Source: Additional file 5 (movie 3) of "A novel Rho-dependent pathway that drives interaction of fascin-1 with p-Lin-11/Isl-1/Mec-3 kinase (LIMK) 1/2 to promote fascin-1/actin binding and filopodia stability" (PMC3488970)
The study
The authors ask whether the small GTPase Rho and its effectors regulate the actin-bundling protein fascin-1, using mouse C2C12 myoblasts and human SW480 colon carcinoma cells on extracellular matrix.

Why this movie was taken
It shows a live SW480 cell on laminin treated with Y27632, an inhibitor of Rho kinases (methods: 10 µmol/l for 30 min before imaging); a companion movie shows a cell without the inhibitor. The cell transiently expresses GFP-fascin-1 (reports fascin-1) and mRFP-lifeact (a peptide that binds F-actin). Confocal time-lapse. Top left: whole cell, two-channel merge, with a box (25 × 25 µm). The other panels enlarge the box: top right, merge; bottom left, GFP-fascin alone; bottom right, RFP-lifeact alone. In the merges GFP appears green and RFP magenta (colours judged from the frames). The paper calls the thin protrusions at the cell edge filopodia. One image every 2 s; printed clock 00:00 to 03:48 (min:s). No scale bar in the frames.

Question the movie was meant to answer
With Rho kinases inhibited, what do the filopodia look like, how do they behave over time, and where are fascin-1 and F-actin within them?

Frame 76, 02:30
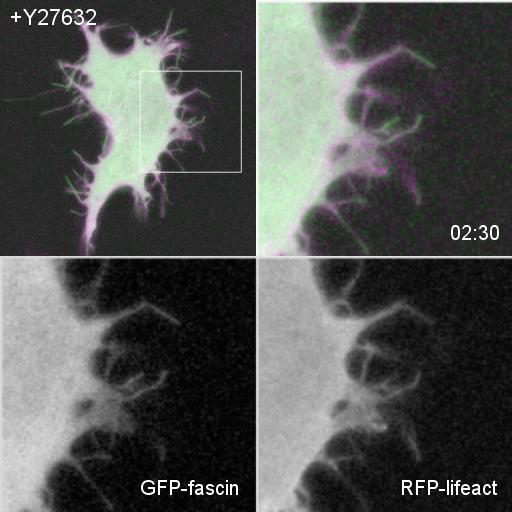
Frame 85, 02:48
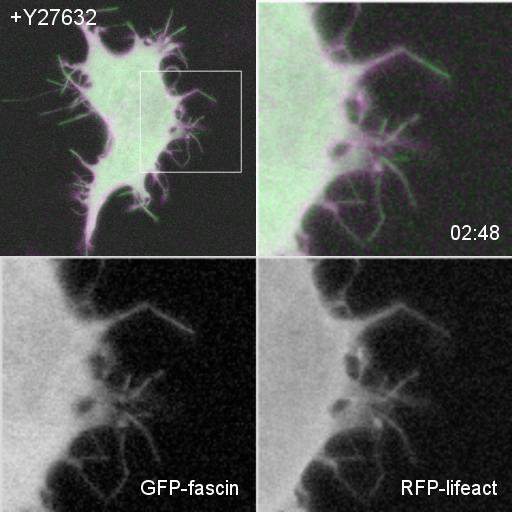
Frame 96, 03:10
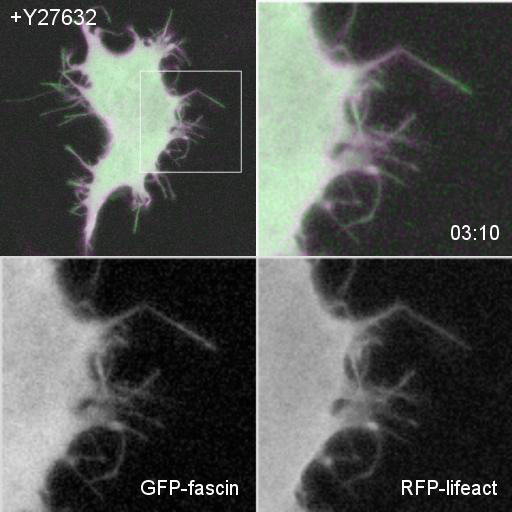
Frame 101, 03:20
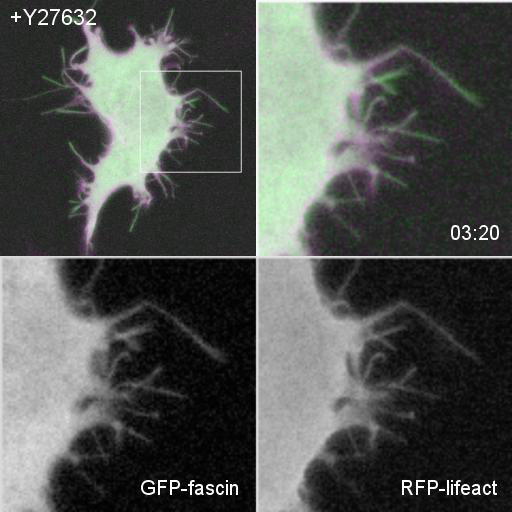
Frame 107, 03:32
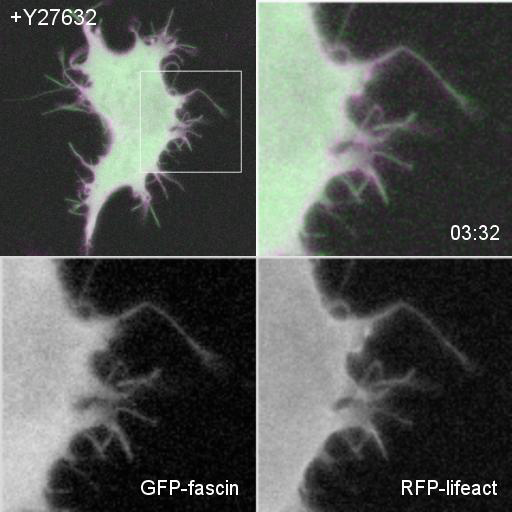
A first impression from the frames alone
The fascin-rich zone seems to travel with the growing tip while older parts of the arm become more lifeact-like. Seen: at 02:22-02:48 nearly the whole new arm is fascin-dominant and the change in balance sits at the corner. By 03:14-03:32 the part next to the corner has drifted toward the balanced or lifeact-rich look of the old shaft, and fascin dominance is mainly distal. By 03:48 the contrast is weak. Inference: the fascin-to-lifeact ratio may report the age of the actin, with fascin loading first and lifeact accumulating, or fascin being displaced, over about a minute. This goes beyond a static base-to-tip difference and could explain why many filopodia are fascin-rich distally. Tilt, chromatic focus and unequal bleaching are alternatives.

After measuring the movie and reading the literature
Fascin-rich outer zone lengthens in one growing filopodium
In one regrowing filopodium, three inner stretches shifted from a fascin-rich look towards balance with an actin marker over about 35-45 seconds while the newest outer part stayed fascin-rich, but whether the age of the actin causes this could not be tested.

What cannot be settled comes first. The idea that the fascin:lifeact ratio reports actin age needs age separated from time and tip distance, a flow measurement, a z-stack and swapped colours. These movies offer none. The test I could run went against a pure clock: age alone explains 17% of the ratio variance, position 44%; adding age, tip distance or time to position gives 60, 59 and 57%, not separable at near-constant growth.

What is seen, in 1 arm of 1 Rho-kinase-inhibited cell: the arm regrows from about 2 to 11 µm at 0.11 µm/s. My grey-panel crops were 2.5 px out of register, so I realigned them and discarded earlier ratios. With local background and bleach correction, the ratio falls at fixed distance from the corner in 3 of 4 zones; at 24-40 px log2 goes from 0.85 to 0.30 in 45 s, fascin down 22%, lifeact up 14%. The fourth zone, 56-70 px, does not change over its shorter 25 s. The merge panel agrees on the three falls at the wider window, but at the narrow window the 40-56 px interval includes zero and both colours fall there. The boundary moves outward unevenly from 12 to 35 px, lagging the tip, so the fascin-rich zone lengthens rather than simply travelling. Near the corner the ratio later rises again.

Bleaching would act the other way. Constant widths, opposite colour changes at 24-40 px and no shift in other thin structures argue against a simple focus change, without excluding tilt. The older hooked arm is not fascin-rich at its outer third in 8 of 8 hand-traced frames, which tip distance alone would not predict.

Repeats are thin. In the control movie 1 filopodium, chosen by eye, shows one mid-shaft bin falling from 1.34 to 0.55 with fascin down and lifeact slightly up, while its innermost bin falls because lifeact rises more than fascin. A second filopodium in the main movie is too noisy to count. Since the control lacks inhibitor, this is no evidence of a drug effect.

The source shows the static gradient (Figure 4, Figure S2); in what I read it does not follow the ratio at a fixed place. The nearest outside paper describes graded fascin loss towards a cofilin-rich base in growth cones. What is left is a fall over time in one arm, with its cause untested: a modest new case of known filopodial sorting.

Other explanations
1. Base-to-tip or tip-distance gradient stretched by growth, with continual fascin exchange (25-30%). For: source gradient; fits nearly as well as age. Against: old arm's tip is not fascin-rich.
2. Tilt and chromatic focus as main cause (about 15-20%). For: one optical plane, arm swings after frame 96, merge h=2 shows both channels falling at 40-56 px. Against: constant widths; opposite-sign change at 24-40 px; ratios begin falling before the swing; mRFP-fascin tips look magenta in S7 (by eye, partner is cytosolic GFP). Not excluded without a z-stack.
3. Unequal bleaching (<5%). RFP bleaches about 11% over the movie and was corrected; it would make the arm greener.
4. Misregistration (<5%). Real in my crops, removed; falls persist in the registered merge.
5. Base thickening or merging with the cell edge: likely contributes in the control's inner bin and the lower filopodium; less so at 24-56 px of the free arm.
6. Cofilin-decorated filaments displacing fascin: untested. Lifeact is reported not to bind cofilin-decorated actin, yet lifeact does not fall at 24-40 px.

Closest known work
PMC3488970 (source, opened): static fascin excess over lifeact towards the tip. Left as new: the fall at fixed position over time, in 1 arm.
PMC9068697 (nearest outside paper, opened, passages): in growth-cone filopodia, fascin-linked actin switches in a graded way to cofilin-decorated actin, fascin declining at the base, bends at the transition. Differs: neurons, cofilin measured, live pair is cofilin with lifeact. Left as new: live fascin/lifeact balance in a regrowing cancer-cell filopodium.
PMC2910478 (opened, passages): crosslinkers sort proximally and distally, with time-dependent T-plastin/actin balance; fascin not imaged.
PMC7688639 (opened, passages): F-actin probes including lifeact distribute unevenly.
PMC10949937 (listing only): fascin bundling slows cofilin disassembly in vitro.

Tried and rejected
Early kymographs used misregistered panels and overstated an abrupt loss at frames 86-92; dropped after a check. Threshold tip tracing hooked onto noise. Cell-wide focus or bleaching shift: no matching shift elsewhere. Pure age clock: R2 0.17. Zone of fixed length behind the tip: it lengthens. Lower filopodium, main movie: inner bin 0.64 to about 0.1 (frames 9-36), but scatter is large (inner bins 1.94 and 0.05, outer 0.17-1.63) and its base fuses with a web, so not counted as a repeat. Frames 105-115 step fits: not interpreted.

